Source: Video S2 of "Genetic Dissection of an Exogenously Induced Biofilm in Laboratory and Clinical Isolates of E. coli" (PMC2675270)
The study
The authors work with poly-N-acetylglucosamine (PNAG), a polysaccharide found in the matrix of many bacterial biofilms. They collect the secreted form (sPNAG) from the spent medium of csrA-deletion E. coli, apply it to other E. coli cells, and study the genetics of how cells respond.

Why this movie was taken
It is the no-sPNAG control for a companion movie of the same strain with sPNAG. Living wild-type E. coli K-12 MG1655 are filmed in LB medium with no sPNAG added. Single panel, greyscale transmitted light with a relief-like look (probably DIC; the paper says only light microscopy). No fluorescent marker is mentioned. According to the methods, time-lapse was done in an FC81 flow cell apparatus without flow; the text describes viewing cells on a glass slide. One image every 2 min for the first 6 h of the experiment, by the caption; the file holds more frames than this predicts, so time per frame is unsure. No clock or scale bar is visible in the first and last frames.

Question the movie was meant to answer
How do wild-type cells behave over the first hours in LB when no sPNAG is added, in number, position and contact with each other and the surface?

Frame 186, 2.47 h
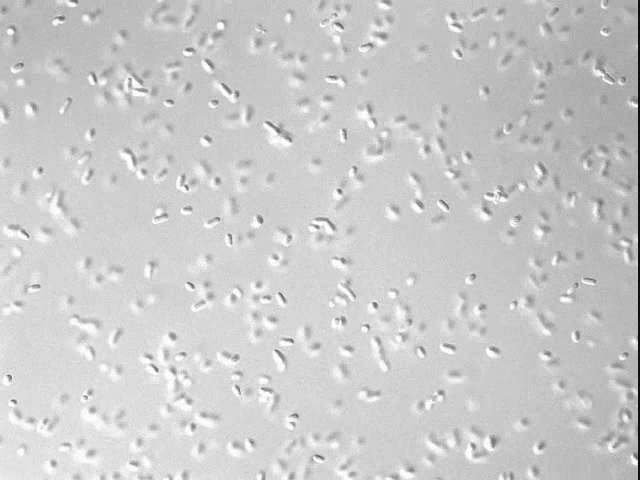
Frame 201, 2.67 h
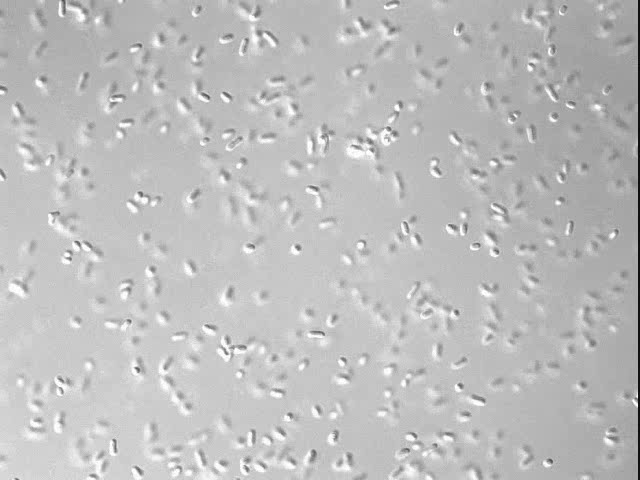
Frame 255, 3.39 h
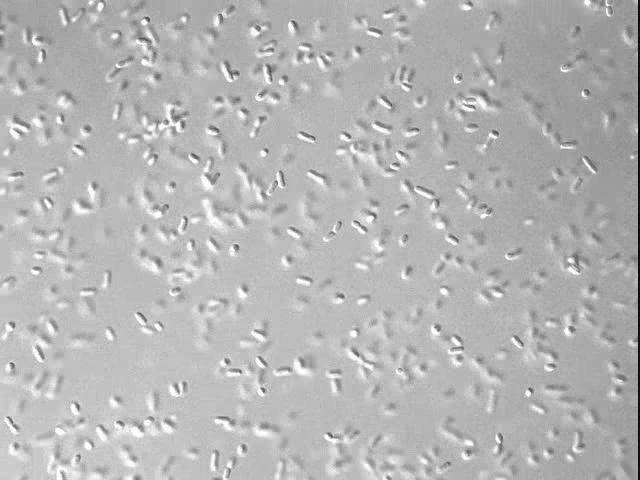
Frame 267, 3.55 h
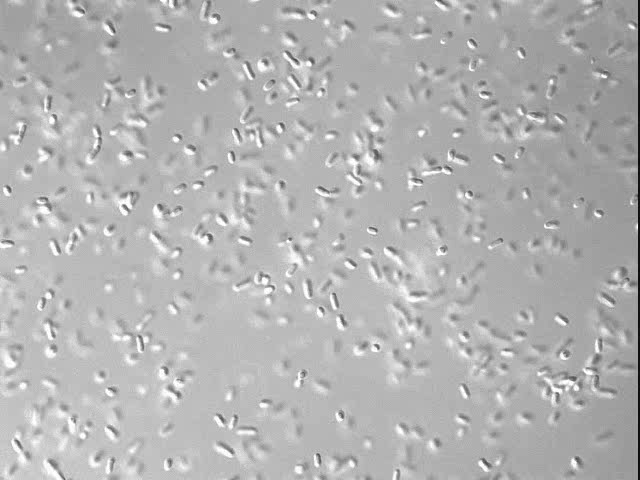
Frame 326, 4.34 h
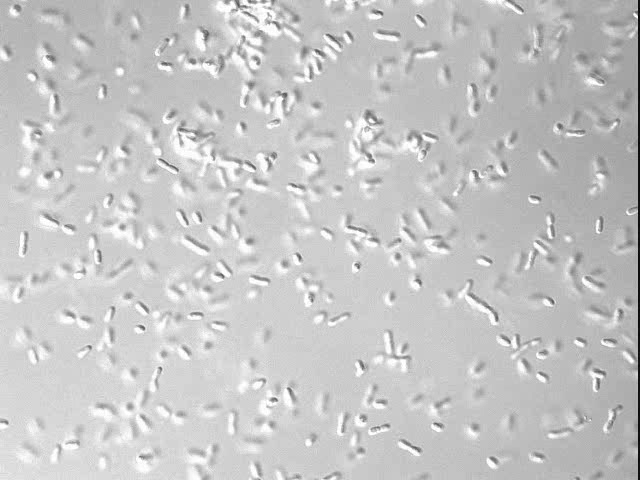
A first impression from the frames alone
A loose gathering keeps one site for hours while changing shape, and may begin earlier than noted. Seen: a knot, strand or crowd recurs at nearly the same site in the images sampled from 2.61 to 5.14 h, while no free cell around it can be followed. A crowd also lies close to this site at 2.39 h, before the onset given in the notes, but continuity from there is unproven. It grows from several rods to perhaps ten to fifteen, then shows no clear net growth after about 4.57 h. Known: antigen 43 can clump E. coli, and chemotaxis to self-produced signals can promote aggregation. Inference: an adherent founder, or a trapped particle or surface defect, may hold a core that cells join and leave. Division inside it must then be balanced by departures, unlike in an ordinary microcolony.

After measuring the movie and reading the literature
One bacterial clump stays put, then vanishes
In one film of drifting E. coli, labelled as having no added sugar polymer, one small clump stayed at nearly the same spot for about two and a half hours, grew, changed shape, then shrank and disappeared; whether its cells were descendants of one founder or passing cells was not shown.

What the movie cannot settle comes first: no individual rod was followed, and a test meant to separate cell exchange from a clump turning on its anchor was inconclusive. In Video S1 the test recognises rigid clusters (0.99 against 0.61), but here the clump resembles its own previous image no more than it resembles other clusters (p=0.40 and 0.058). The cause is therefore inferred.

What is seen is one clump at one place in one movie. The file holds 83 distinct images, between which free cells reshuffle. A group of cells lies at (366,150) in 37 of 37 distinct images of frames 196-391, and in 1 of 12 afterwards. My first chance test also fired at an image edge and at one late place. With uneven contrast removed those two vanish, while the site keeps a rank of 0.983 against a random maximum of 0.717.

A small object is present earlier than the first reader could show: in 11 of 12 images of frames 132-195, matched by none of 224 control points. By eye it is often a blurred pair or short chain. Its area goes up and down, and a stricter density measure finds it in only 6 of 12, so descent from it is likely but unproven. A second place scored higher in that early period, which makes such anchoring look ordinary.

The clump enlarges until about 4.7 h, then shrinks and is gone by about 5.3 h. It does not hold a plateau, so the argument that division must be balanced by departure weakens, although a flat stretch between frames 201 and 294 leaves room for it. I favour a loosely attached founder growing by division and then coming off (55%), over an anchored clump fed mainly by passing cells (30%). A surface mark is less likely: none is visible beforehand and the place stays mostly empty afterwards. A stage shift at the last step remains possible.

There is no replicate. The supplied Video S3, captioned as UV-killed cells with sPNAG, is the same footage. Cell lengthening and unpinned free cells fit the S2 label better, without proving it.

The paper says no similar activity occurred without sPNAG. One loose, temporary clump does not overturn its contrast with the many fixed clusters of Video S1. E. coli aggregates with cells joining, leaving and dispersing, and slow-growing attached MG1655 clusters, are already known. What remains is one unreported instance.

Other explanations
1. Anchored dynamic aggregate with cells joining and leaving as the main process: about 30%. For: uneven growth, shape change, later loss, and published turnover and dispersal. Undecided: arrangement matching gives site 0.478 against other clusters 0.492 in frames 196-290 (p=0.40) and 0.517 against 0.466 in 295-385 (p=0.058); it recognises rigid clusters in Video S1 (0.99 against 0.61). Reorientation and exchange both predict this.
2. Trapped particle or surface defect: about 8%. Against: no mark in the early median background; after loss only 1 of 12 images is occupied. A small particle that left with the clump is not excluded.
3. Chance crowding, or camera or repeated-frame artefact: under 3% after the corrected test.
4. A stage or focus shift as the cause of the final disappearance only: about 20%; no fixed marker exists and the right-edge clump wanders. It would not explain the preceding shrinkage easily.
5. Wrong label, so that this is UV-killed cells with sPNAG and the clump is PNAG nucleation: about 10-15%, overlapping with the above. Against: longer, more crowded cells over time and unpinned free cells, unlike S1. UV-killed cells may elongate and S1 differs in camera set-up, so not decisive. If the S2 label holds, self-made PNAG is less likely: a pga reporter was undetectable in wild type.

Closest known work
Nearest, PMC5056481 (passages opened): E. coli W3110 Ag43 aggregates stay dynamic in size, cells continue leaving and joining, and aggregates disperse after about 2 h. Same: loose changing clump that later disperses. Differs: dense resuspended cells, many aggregates, mutants tested, no fixed site in the passages read.
PMC4604555 (passages opened): MG1655 in LB on PET; adherent cells form small clusters from about 3 h, surface generation time over twice that in bulk, early adhesion reversible. Same: strain, medium, slow surface cluster. Differs: PET, separate specimens rather than one followed cluster, and daughter loss did not explain slow growth.
PMC5856753 (search abstract only): polar adhesion shapes microcolonies.
PMC4944170 (search abstract only): E. coli clusters on surfaces.
Left as new: only this single unreported instance in an untreated control, with its rise and loss at one site.

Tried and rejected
Uncorrected density test: also fired at an edge and at one late place, so replaced by a contrast-corrected version. Phase correlation for drift: uninformative. Arrangement matching for exchange: no separation from other clusters although it works in S1; undecided, not evidence for turnover. Surface-mark search in the median background: none seen. Video S3 as a control: identical footage. Sub-window growth fits: 0.39 h and 2.25 h, inconsistent. Right-edge clump as position marker: wanders. Tests that cannot be run here: two-colour mixing for exchange, fast 3D tracking, mutants, inspection of the bare surface.

